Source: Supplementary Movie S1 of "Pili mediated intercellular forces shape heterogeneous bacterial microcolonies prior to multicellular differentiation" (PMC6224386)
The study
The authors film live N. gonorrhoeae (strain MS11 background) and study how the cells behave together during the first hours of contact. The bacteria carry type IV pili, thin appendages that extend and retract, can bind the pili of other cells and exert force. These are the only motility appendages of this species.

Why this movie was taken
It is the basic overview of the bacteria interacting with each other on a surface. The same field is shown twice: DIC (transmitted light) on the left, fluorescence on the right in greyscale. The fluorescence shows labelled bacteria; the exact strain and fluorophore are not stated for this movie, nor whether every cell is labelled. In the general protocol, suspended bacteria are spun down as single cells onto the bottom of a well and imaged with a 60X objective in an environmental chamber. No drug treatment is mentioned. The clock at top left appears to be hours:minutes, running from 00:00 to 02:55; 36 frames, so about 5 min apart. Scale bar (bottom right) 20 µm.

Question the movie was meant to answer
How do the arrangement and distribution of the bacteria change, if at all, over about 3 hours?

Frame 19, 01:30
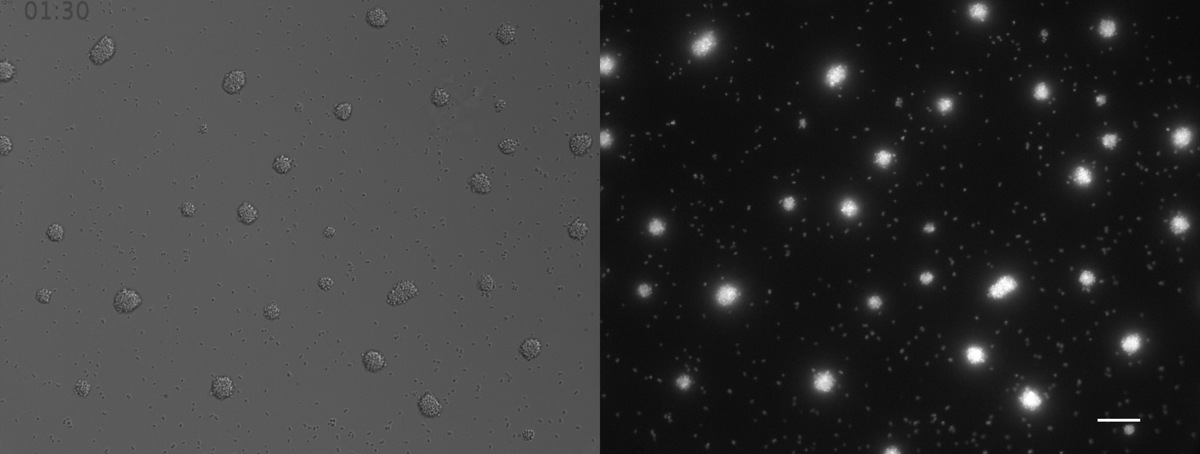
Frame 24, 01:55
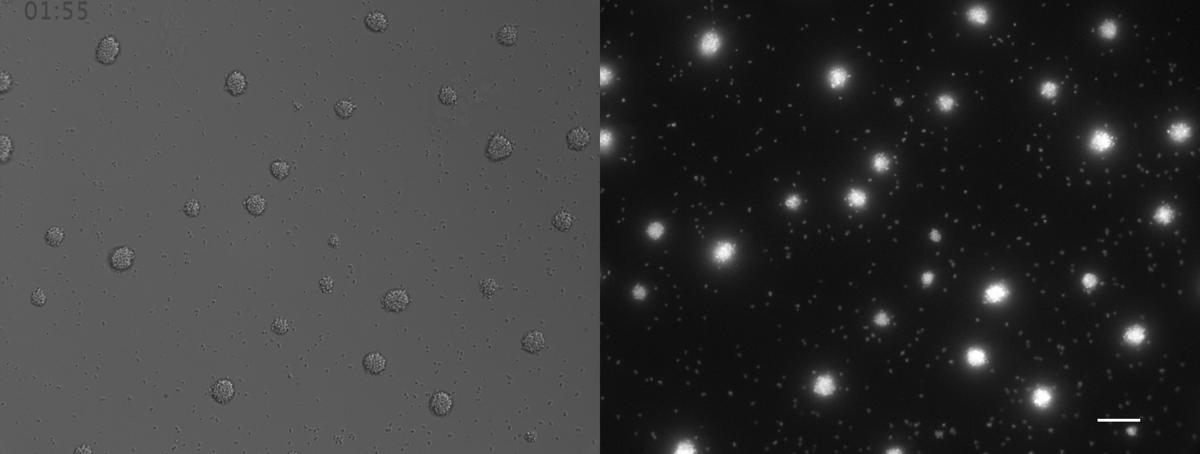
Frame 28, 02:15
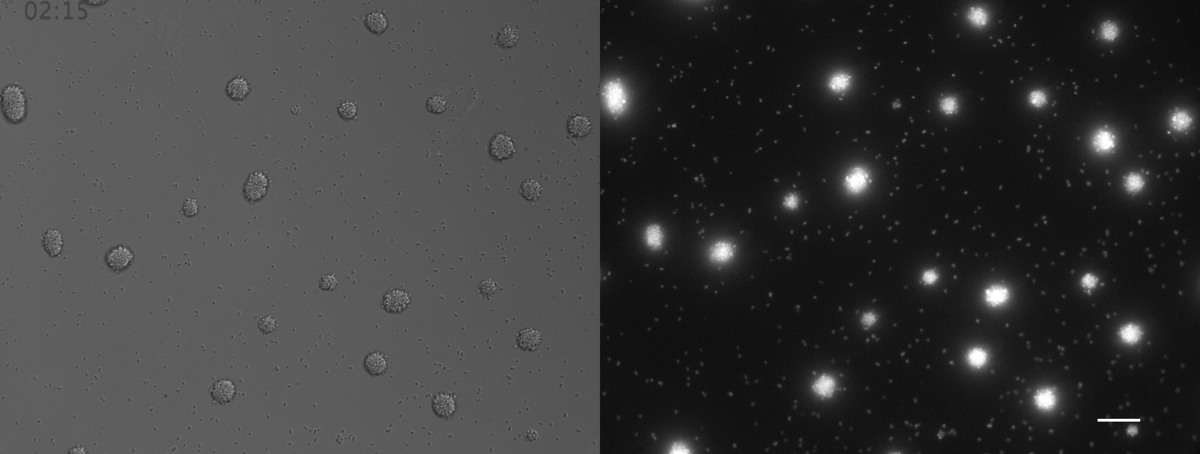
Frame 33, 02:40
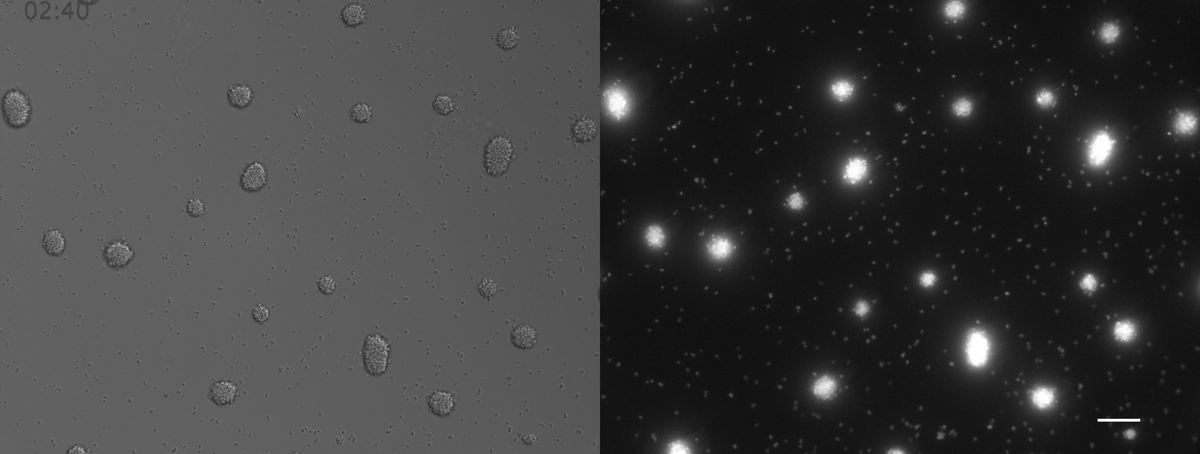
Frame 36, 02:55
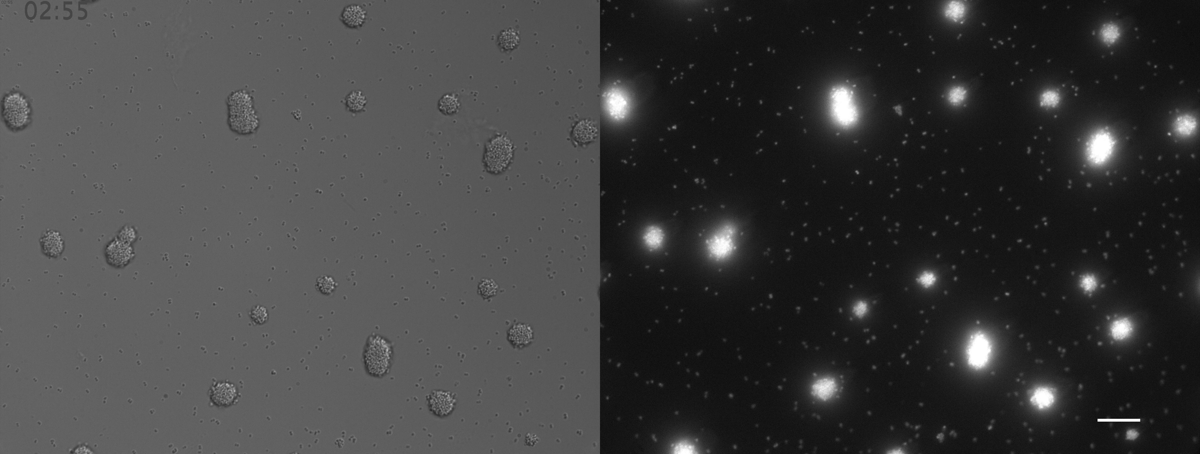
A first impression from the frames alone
Pairs wait about 20-40 µm apart, then collapse together within one 5 min interval. Seen: several pairs sit apart for many frames and are joined in the next, while typical colonies move only about a micrometre per interval. Established: pili usually reach only a few micrometres. Inference: jumps that large and that end on a neighbour are not expected from typical crawling. They could be rare fast crawling that happens to hit, or pulling by something longer than an ordinary pilus: unusually long pili or bundles, extracellular DNA threads, or an inconspicuous chain of cells in the gap. Against steady attraction, one pair separates before fusing and one large colony jumps away from its neighbour.

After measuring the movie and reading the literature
Bacterial clumps merge across gaps wider than pili
In one film, 12 pairs of gonorrhoea bacterial clumps went from separated (usually by 12-21 micrometres of empty space) to fused within five minutes, far more often than randomly directed steps predict, but what pulls them together was not seen.

Gonococcal microcolonies grow largely by fusing. The first reader saw late pairs wait well apart, then become one within a 5 min interval.

The limits come first. One movie carries this. No test here shows what pulls: fast filming, labelled pili, DNase and a pilT control do not exist for this film. The direct aim test came out against aiming: of 6 late non-merging jumps over 10 µm, 1 headed toward the nearest colony.

The mergers are real. Linking found 12 in frames 17-36, and 10 are in frame pairs I viewed. The quoted 20-40 µm is centre distance; the empty gap was 12-21 µm in 11 and 31 µm in one. Colonies that do not merge move a median 0.8 µm per interval. 'Wait, then collapse' is too clean: in 12 of 12 the gap had already narrowed in the previous interval, by about 4 µm, although selecting pairs that merge favours this.

Is this chance? With step directions redrawn at random, 0.2-0.4 contacts are expected against 12; a 5 µm capture shell gives 1.8. An instant-capture shell of about 15 µm would reproduce the count, but only as an effective number, because 13 of 20 pair-intervals below 18 µm did not merge and 5 of 12 mergers started farther out. Merging falls steeply with gap: 7/20 below 18 µm, 4/87 at 18-24, 1/565 beyond. Brief excursions between frames were not modelled and remain the main rival.

Uniform flow does not fit: two colonies moved in opposite directions in one interval while surface cells stayed still. No cell chain is visible in the pairs viewed in DIC. In 5 of 12 mergers one partner stayed put while the other travelled; in 6 neither stayed. One colony lunged 18 µm, went back about 15 µm, then fused.

The link is inference. Typical pili are about 1 µm, but lengths are exponential, about 200 are made per cell per minute, and pili over 10 µm have been reported. Rare long pili or bundles could bridge about 15 µm, marginally if single and short-lived. DNA threads or relays stay open.

The source paper says retracting pili pull colonies together in seconds. Figs 1 and 2 show mergers, and Fig. 2 measures shape after contact; what I read gives no capture distance. PMC4565587 already described colonies 8 µm apart that rest, then merge, and proposed waiting for long pili. So the behaviour is known in kind; the additions are wider gaps, a count of merging against gap, and the excess over random steps.

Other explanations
1. Undirected fast crawling that happens to hit. Against: under 1 contact expected versus 12. For: the 6 late non-merging jumps over 10 µm are not aimed at the nearest colony (1 of 6 toward it, mean cosine -0.30 ± 0.23), nor are 5-10 µm steps (7 of 13 toward, cosine -0.03); 18 jumps over 8 µm (frames 10-35) show no aim at a summed-neighbour direction (mean -0.12). Excursions shorter than 5 min would be under-counted and were not modelled. About 17%.

2. Steady long-range attraction. Against: at 15-21 µm gaps mean approach is indistinguishable from zero (0.25 ± 0.32 and 0.05 ± 0.22 µm per 5 min). For: weak bias at 21-25 µm (0.24 ± 0.10, n=106), 1-3 µm steps lean to the nearest colony (67% of 108), and the last gap change was inward in 12 of 12. Excluding merging intervals biases resting values low. About 7%.

3. Extracellular DNA or another thread. Nothing seen in DIC gaps, but neither would pili be. The single lunge and return fits an elastic tether or opposing neighbours. About 12%.

4. Chain of cells in the gap. In the pairs viewed in DIC (24-25, 30-31, 35-36) only scattered, mostly stationary cells lie there. About 2%; a pilus relay through them is not excluded.

5. Artefact of linking, drift or scale. Drift is sub-pixel; 10 of 12 mergers viewed. About 3%.

6. Flow. At 30-31 one mover went up and one down while surface cells stayed put. About 2%.

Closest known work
Nearest: PMC4565587 (opened, keyword passages), Pili-Induced Clustering of N. gonorrhoeae, 2015. Same: two large colonies with edges about 8 µm apart stay 'relatively immobile for quite a long time until the cells attract' and merge; the authors suggest a wait for enough long pili and model an exponential waiting time (18.3 min glass, 4.6 min plastic). It cites pili over 10 µm. Left as new: gaps of 12-21 µm (11 of 12 mergers), a count of merging against gap, and the excess over random steps; the model's pilus shell is 1.6 µm per colony. It also models no motility above 3.5 µm radius, while colonies above that here still lunge.

PMC8132470 (opened, passages): simulates colony motility and coalescence with 1.2 µm pili; no long capture distance in those passages.

PMC8914258 (opened, passages): about 196 pili per cell per min, exponential lengths of 0.78 µm; over 30 µm only at pH 5.5 without retraction. Gives pilus supply, not colony attraction.

PMC6224386: source paper. Other papers were search results only, not opened.

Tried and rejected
Corrected on re-check: the first version listed 23-24 among mergers where a partner kept 83-100% of its footprint; the value is 73%, and one-sided travel holds in 5 of 12, so it is no longer a general claim. 'Sharp range' was withdrawn. 'Most long moves end on a neighbour' was withdrawn, because when both partners move the closing is shared. S2 no longer counts as a repeat.

Came out against aiming: non-merging jumps over 5 µm, against nearest and summed-neighbour directions. Steady drift at rest: weak and inconsistent by gap. A three-body assignment at 11-12 with a 37.5 µm gap was dropped. Frames 10-35 give the same excess (18 versus 0.74 expected with a 2 µm shell), but were not checked by eye before frame 17. Searches on long-range attraction, bundles and eDNA gave no direct match. One script failed on syntax.

